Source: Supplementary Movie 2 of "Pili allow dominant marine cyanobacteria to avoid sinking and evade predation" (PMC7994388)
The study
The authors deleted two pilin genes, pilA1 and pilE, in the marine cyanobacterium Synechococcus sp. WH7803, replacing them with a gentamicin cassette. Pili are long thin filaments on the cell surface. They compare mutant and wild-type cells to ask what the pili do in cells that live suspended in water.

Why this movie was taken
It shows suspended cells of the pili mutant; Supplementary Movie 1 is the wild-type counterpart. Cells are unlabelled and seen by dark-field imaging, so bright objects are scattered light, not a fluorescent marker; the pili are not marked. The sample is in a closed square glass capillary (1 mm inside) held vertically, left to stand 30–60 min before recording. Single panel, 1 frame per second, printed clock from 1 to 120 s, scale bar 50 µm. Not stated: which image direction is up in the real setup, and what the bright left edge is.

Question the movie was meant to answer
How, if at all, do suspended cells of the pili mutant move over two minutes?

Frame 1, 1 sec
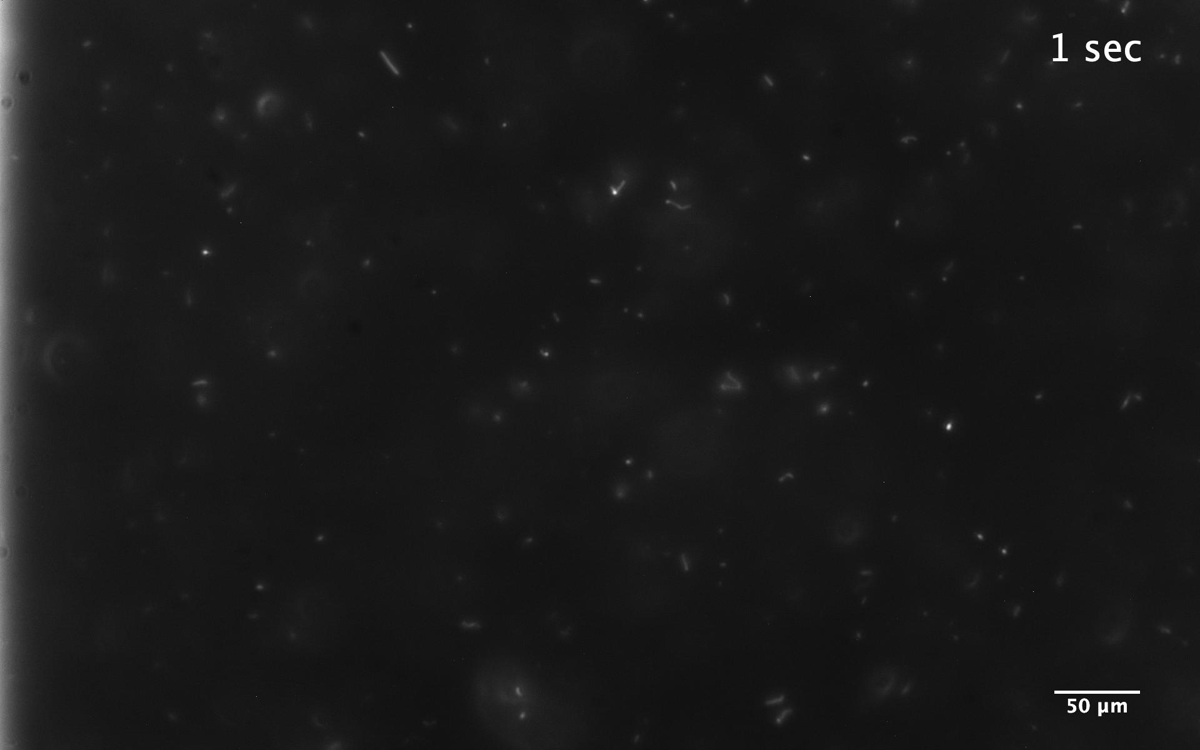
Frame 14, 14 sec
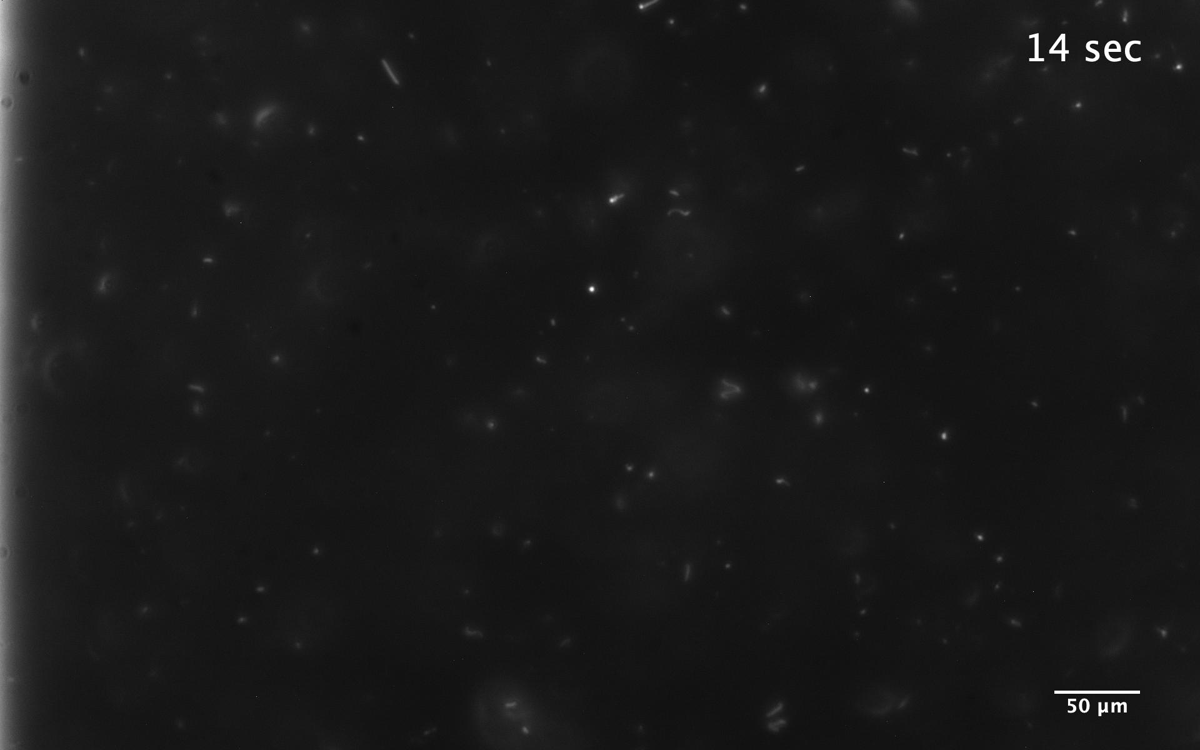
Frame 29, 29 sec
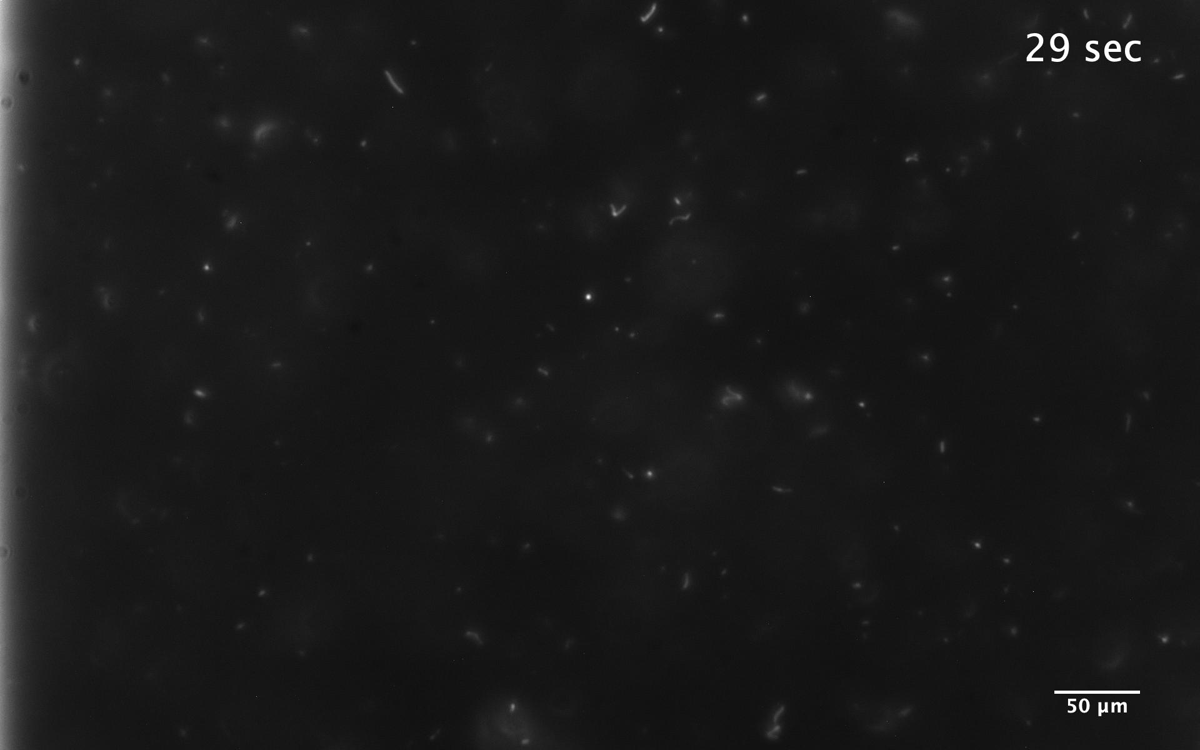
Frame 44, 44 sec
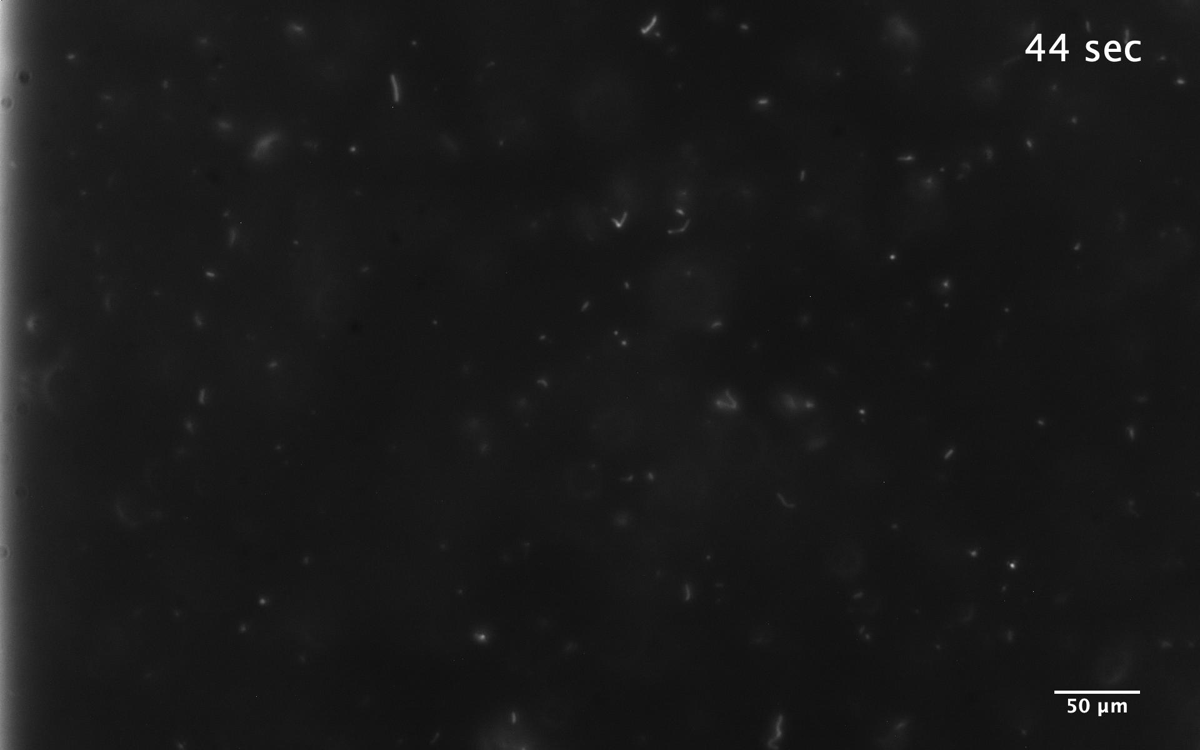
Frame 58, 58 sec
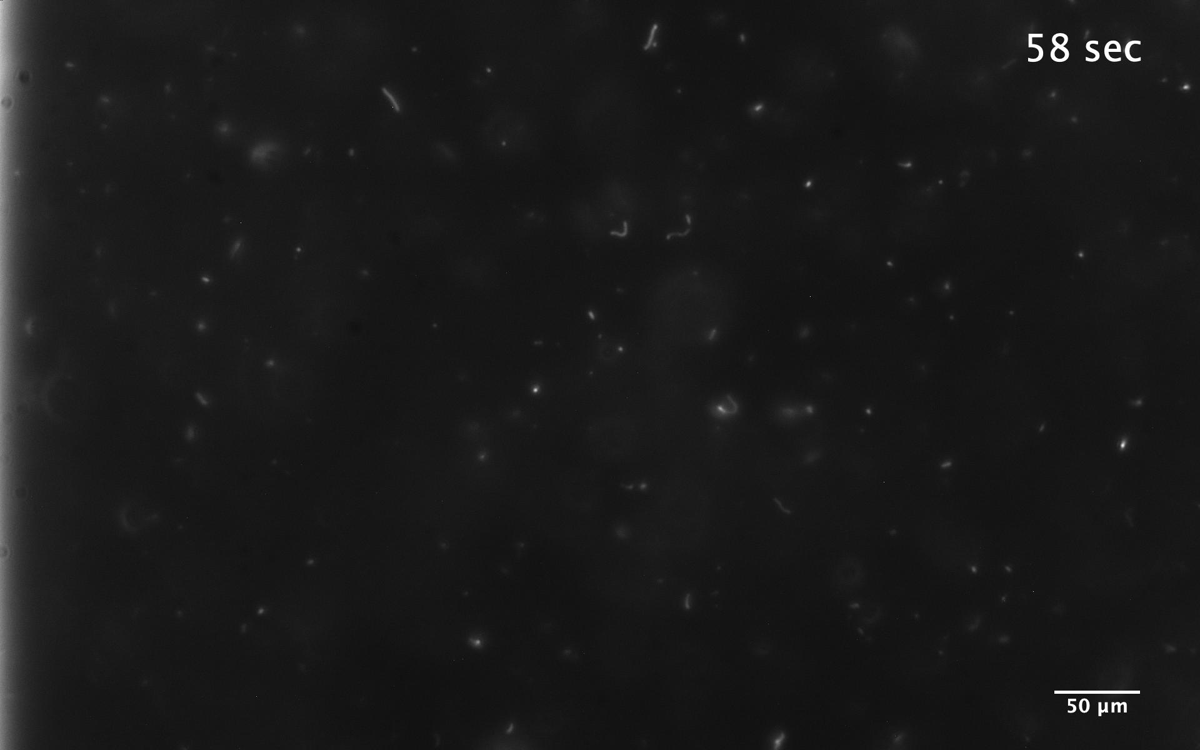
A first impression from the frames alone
Cells without the pilins drift steadily one way while wild-type cells do not, with similar jostling. In the mutant, 95% of 144 bodies followed for at least a minute move toward the image bottom, with a median of 0.23 µm/s and no swimming runs. In the wild type the median is -0.04 µm/s, with jostling of about the same strength. Added drag on each cell should reduce drift and jostling together. That leaves loose links between cells or material, a density difference, or different slow currents in the two capillaries. If pili keep cells from sinking, this would be a use for them in open water, away from any surface.

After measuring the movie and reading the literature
Cells without pili drift but jostle just alike
In one movie per strain, cells lacking pili move steadily down the picture and normal cells do not, yet short cells of both kinds jostle about equally, so a large extra drag from the pili does not explain the difference in these recordings; what does is untested.

What cannot be settled comes first: there is one field movie per strain, no tracer beads, no inversion and no complemented strain, and nobody saw whether the wild-type cells still carried pili in the capillary. The cause of the drift difference is therefore untested.

The difference itself is real in the pixels. In the mutant, 147 of 153 bodies move toward the image bottom, at a median 0.237 µm/s; in wild type 90 of 231 do, at -0.041. Specks fixed in the image do not move. This is the paper's own result, 8.4 mm/day sinking against 0.8 mm/day uplift (Fig. 4b), though the movies show larger values.

What I did not find in the paper is the jostling. The same drag governs how fast a passive cell sinks and how much it diffuses. Among short bodies, 73 mutant and 169 wild type, the diffusion ratio is 1.04 (0.93-1.15). Simulated bodies with twofold and tenfold drag placed on the real background were recovered correctly, and only 1 of 169 short wild-type bodies approaches the tenfold level that the authors' bound invokes. Against strict equality, the shortest bodies give a 5-second ratio of 1.19 (1.01-1.41), and the 10-second limit reaches 1.47, so modest drag remains possible. Bodies of 5 µm and more go the other way, probably because the mutant movie holds longer bodies and bent rods. Size does not explain the drift, since 68 of 73 short mutant bodies also move down.

Links between cells are not visible at these scales: lag dependence matches free diffusion and close pairs barely move together. Density or coat differences and currents remain. The mutant drifts faster in mid-channel, suggesting some flow, but the wild type shows no such profile, and the difference survives extrapolation to the left edge, if that is the wall. Brighter and longer bodies move down relative to others in both movies, hinting that wild type also settles; focus confounds this.

The phenotype over days is not in doubt. In Fig. S6 the mutant goes deeper and faster, while wild type also leaves the top layer by day 4. Figs S3 and S4 show no size difference in culture. The 2025 review repeats the drag account, and the nearest work in another species measures sedimentation, not single-cell drag. What is new is narrow: in these two recordings, large per-cell drag is not seen.

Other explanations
(1) Large per-cell pilus drag (the paper). For: flask and column assays, 2614/439 tracked cells, and the shortest-bin 5-s ratio of 1.19 (1.01-1.41), which permits a small drag effect. Against: 1 of 169 near the tenfold level, injected drag recovered, rising wild type. Escape: pili sheared off or retracted in the capillary; then they could not act on these tracks either. About 8%. (2) Loose links or a gel. For: Fig. 1a shows free pili lying between cells. Against: wild-type D for 3-4 µm bodies falls from 0.273 to 0.189 over lags of 1-20 s, as free diffusion does in simulation, 0.267 to 0.184; pairs 5-12 µm apart correlate 0.01-0.07, no more than in the mutant. Not excluded over days in flasks. About 10% here. (3) Currents alone, no strain effect. For: one movie per strain, no beads, mutant mid-channel maximum. Against: wall-extrapolated difference, authors' report of uplift in almost all replicates, column data. About 15%. (4) Longer bodies sink. For: they are longer and drift faster. Against: 68 of 73 short ones move down too. Under 10% as sole cause. (5) Density or coat difference, alone or with flow: not tested, left by elimination. (6) Stage drift or splicing: excluded.

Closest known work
Nearest: PMC7994388 (source, opened): same drift difference, explained by drag; what is left as new is only the diffusion comparison. PMC12288463 (2025 review, passages opened): repeats the drag account, no new test there. PMC8092324 (passages opened): unpiliated pilB mutant of Synechococcus elongatus sediments fast; same link, other species, no single-cell drag. PMC8205485 (passages opened): Synechocystis blooms, polysaccharide and pili; aggregates, not single cells. PMC9568603 and PMC6700329 (abstracts only): pili on beads; aggregation. Searches on pili and drag or diffusion found no matching test, within openly licensed papers.

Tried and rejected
Stage drift, splicing, duplicate frames: rejected. Size alone: rejected. Tethering or caging in wild type: not seen. Tracker blind to drag: rejected by injection. Wild-type channel-flow profile: hinted by a quadratic but the duct fit includes zero. Matching the Movie 3 and 4 cells to Movies 1 and 2: no match, residuals 1.2-1.5 µm. My earlier limit of 10-25% extra drag was too tight for the shortest bin and is widened. A first scale-bar reading (115 px) was wrong, replaced by 94 px; a first morphology script failed and was rerun.

